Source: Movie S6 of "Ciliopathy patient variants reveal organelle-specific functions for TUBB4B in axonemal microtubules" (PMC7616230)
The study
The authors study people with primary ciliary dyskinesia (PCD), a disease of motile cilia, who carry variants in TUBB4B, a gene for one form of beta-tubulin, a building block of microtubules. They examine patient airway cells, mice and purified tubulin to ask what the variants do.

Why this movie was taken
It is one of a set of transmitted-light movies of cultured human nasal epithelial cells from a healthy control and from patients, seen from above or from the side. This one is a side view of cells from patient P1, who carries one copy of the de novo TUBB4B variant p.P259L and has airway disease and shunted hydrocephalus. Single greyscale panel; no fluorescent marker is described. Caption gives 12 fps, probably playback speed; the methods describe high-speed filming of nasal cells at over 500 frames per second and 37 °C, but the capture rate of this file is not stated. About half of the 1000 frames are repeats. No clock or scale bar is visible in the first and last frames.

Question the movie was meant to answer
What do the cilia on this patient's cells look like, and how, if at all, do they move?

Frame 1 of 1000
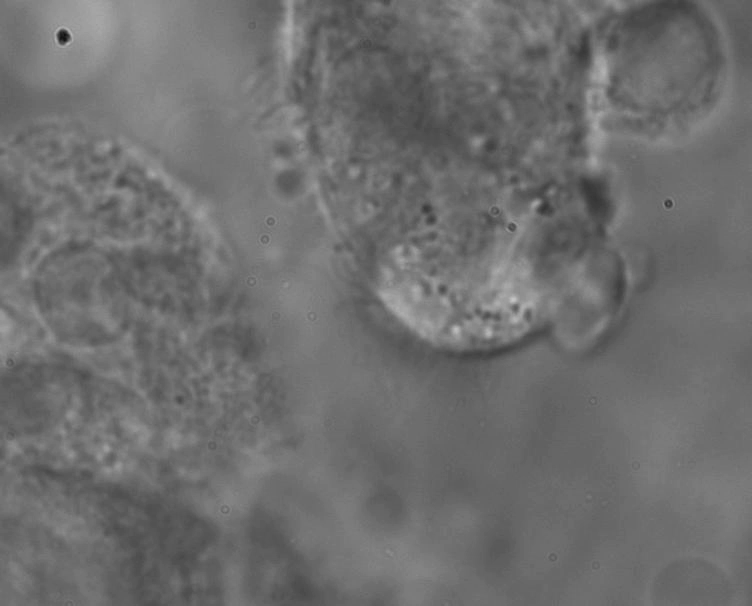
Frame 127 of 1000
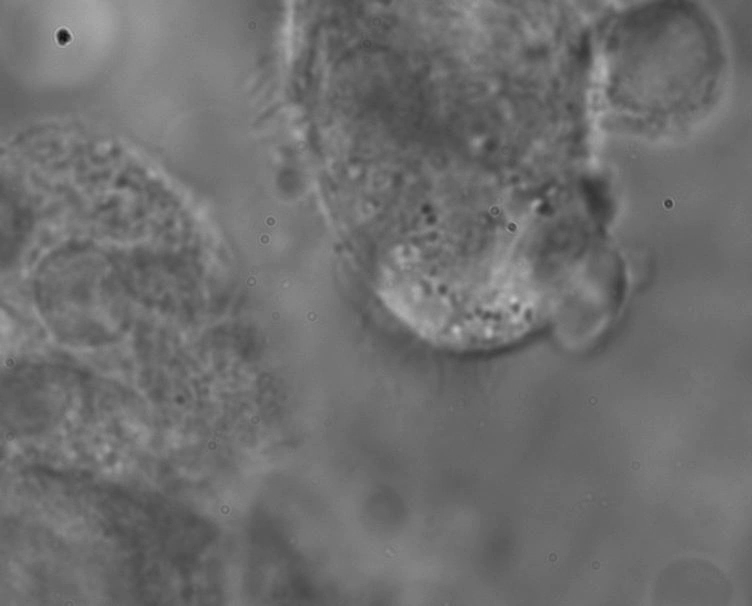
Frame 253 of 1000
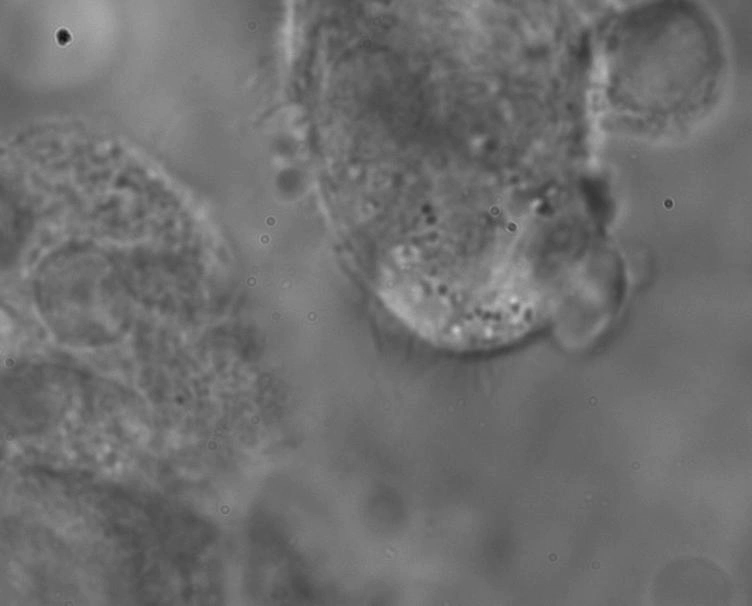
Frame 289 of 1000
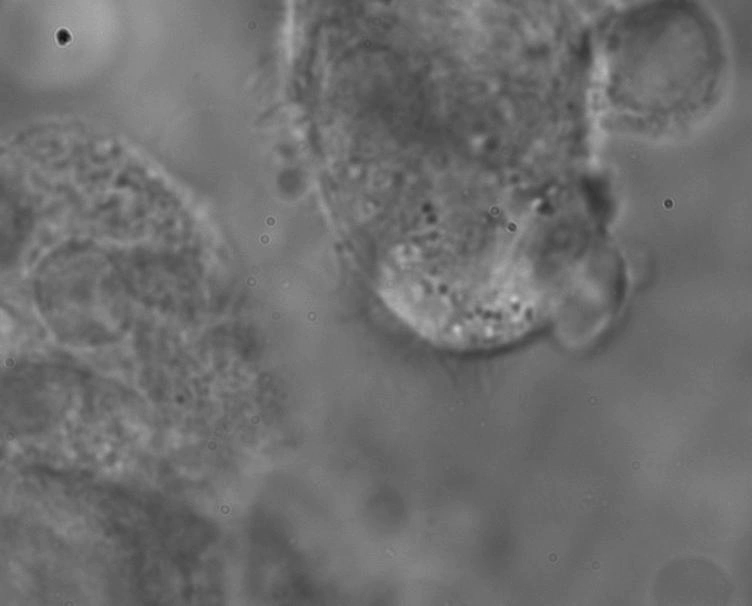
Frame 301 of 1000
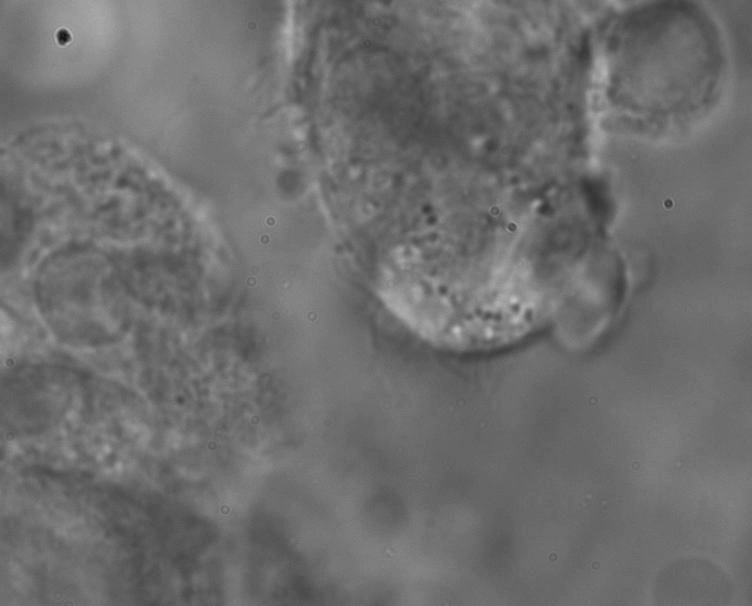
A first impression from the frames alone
A nearly twofold spread of beat periods on one cell or cluster. The notes measure about 43 frames on the flank, 53 at the turn, 80 below the dome and 51 for the strand on the upper flank. Each repeats fairly regularly, so the fault looks like different settings per cilium and not noisy beating. Cilia on one cell share cytoplasm and ATP supply, so a cell-wide shortage does not easily explain it. Inference: axonemes could differ in length, age, dynein loading or mutant-tubulin content. The edge may, however, belong to more than one cell.

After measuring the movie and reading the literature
Neighbouring patient cilia keep different steady beats
Along one edge of a cell or cell cluster from a patient with a tubulin variant, five visible cilia or cilium groups each beat fairly steadily, but their rhythms differ almost twofold; whether they sit on one cell is unknown.

What is missing comes first. The claim is about cilia on one cell, and this movie cannot show cell borders. It also needs healthy cells with equally sparse cilia, and the paper's movies contain none. The cause is therefore untested.

What is seen is solid but small: one cluster in one movie. Five of five in-focus sources along the edge have clear periods: flank 43.1 file frames, upper fringe 51.8, turn 52.5, and two dome strands near 81 and 84. They form three classes with a 1.9-fold spread. The first reader's numbers are reproduced. A self-matching test with no narrow filter gives cycle lengths of 40-46, 48-60 and 74-88 frames for flank, turn and dome, which do not overlap; CVs are 4-7%. Each period has its own place of maximum power. Flank and turn sweep the same space yet slip past one another (locking 0.14). Vibration and compression rhythms have other periods.

In the other patient side view, P8, five of five tested spots are also steady, at 38 to 66 frames, and two about 16 px apart differ 38 to 62; one of these is twice the vibration period, so it deserves caution. The healthy side view varies less close to the surface (CV 5.7%) but much more further out (18.6%), and its dense carpet hides single cilia. Healthy uniformity may simply reflect coupling or averaging.

Some results pull the other way. Fringe and turn share almost one rate, and so do the two dome strands, which suits regional or cell-by-cell control. A weak coupling test was borderline positive. One kymograph strip for the flank was contaminated, and length tracing failed, so length cannot be ruled out.

I favour sparse cilia showing unentrained intrinsic rates (0.50) over different cells with different rates (0.35). The paper's electron microscopy shows axonemes from intact to disordered in other patients, a plausible but untested source. Mutant-tubulin content setting each cilium's rate gets 0.12.

The paper already calls this beat slow and dyskinetic; Fig 1W plots beat frequency for P9 only. Tracking isolated cilia in PCD, drifting flagella with different intrinsic rates, and uncoordinated residual cilia in CCNO patients are in print. What remains new is the per-cilium periods and steadiness in these two movies: a modest, descriptive addition.

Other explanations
(a) Different cells, each with its own rate: 0.35. For: rates group by place (flank 43; dome 81 and 84), and flank and dome look separate. Against: turn (52.5) and dome (81) appear on one continuous bright edge, but that edge may be more than one cell. (b) Load, length, angle or viewing depth: 0.10. For: dome strands are faint and partly defocused. Against: by eye the fastest strand is not the shortest (about 75 versus 58 and 48 px in a handful of frames); automatic lengths failed, so this is weak. (c) Vibration, codec or harmonic error: 0.03. Against: wrong periods, and three separate power peaks. (d) One cell-wide ATP or calcium shortage alone: 0.02 if the edge is one cell; not excluded if it is several cells.

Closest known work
Nearest in organism and method: PMC4518617 (opened in full, a short abstract): tracks tips of isolated nasal cilia in controls and PCD and says this helps when beating is partly kept; it reports no spread within a cell or TUBB4B. Nearest in phenomenon: PMC4113993 (passages opened): Volvox flagella on separate cells have distinct intrinsic rates and drift when coupling is weak. PMC11115999 (passages opened): cites CCNO patients with few residual cilia, motile without obvious defects in one report and uncoordinated in another. PMC3562218 (passages opened): quantitative beat pattern in PCD. PMC7616230 (source, opened): slow dyskinetic beat. PMC4204823 (not opened; abstract seen): Spag6-null tracheal cilia slow and unsynchronised. PMC10820790 (not opened; abstract seen): Tubb4b in mouse multiciliogenesis. Left as new: only per-cilium periods and steadiness for P1 and P8 in these two movies. The search was ten queries of open abstracts, so older work on single-cilium variation could be missed.

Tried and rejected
Codec rhythm, repeats and vibration as cause. 2:1 relation of the 92-frame strand to the flank: locking only 0.27. Fringe-turn locking 0.71 and fringe-dome 2:3 locking up to 0.51: short records with near-commensurate periods, not claimed. Weak flank-turn coupling: borderline positive, unresolved. Flank kymograph strips at offsets 22 and 32 were contaminated by the turn cilium and gave about 53 frames or 19 cycles; replaced by region spectra and self-match. Automatic length tracing failed: median 74, 69 and 45 px with upper tails above 100. Hz not given; capture rate unknown. The earlier draft's 'partly supported' and 0.2 for the novel case were too generous and are lowered.

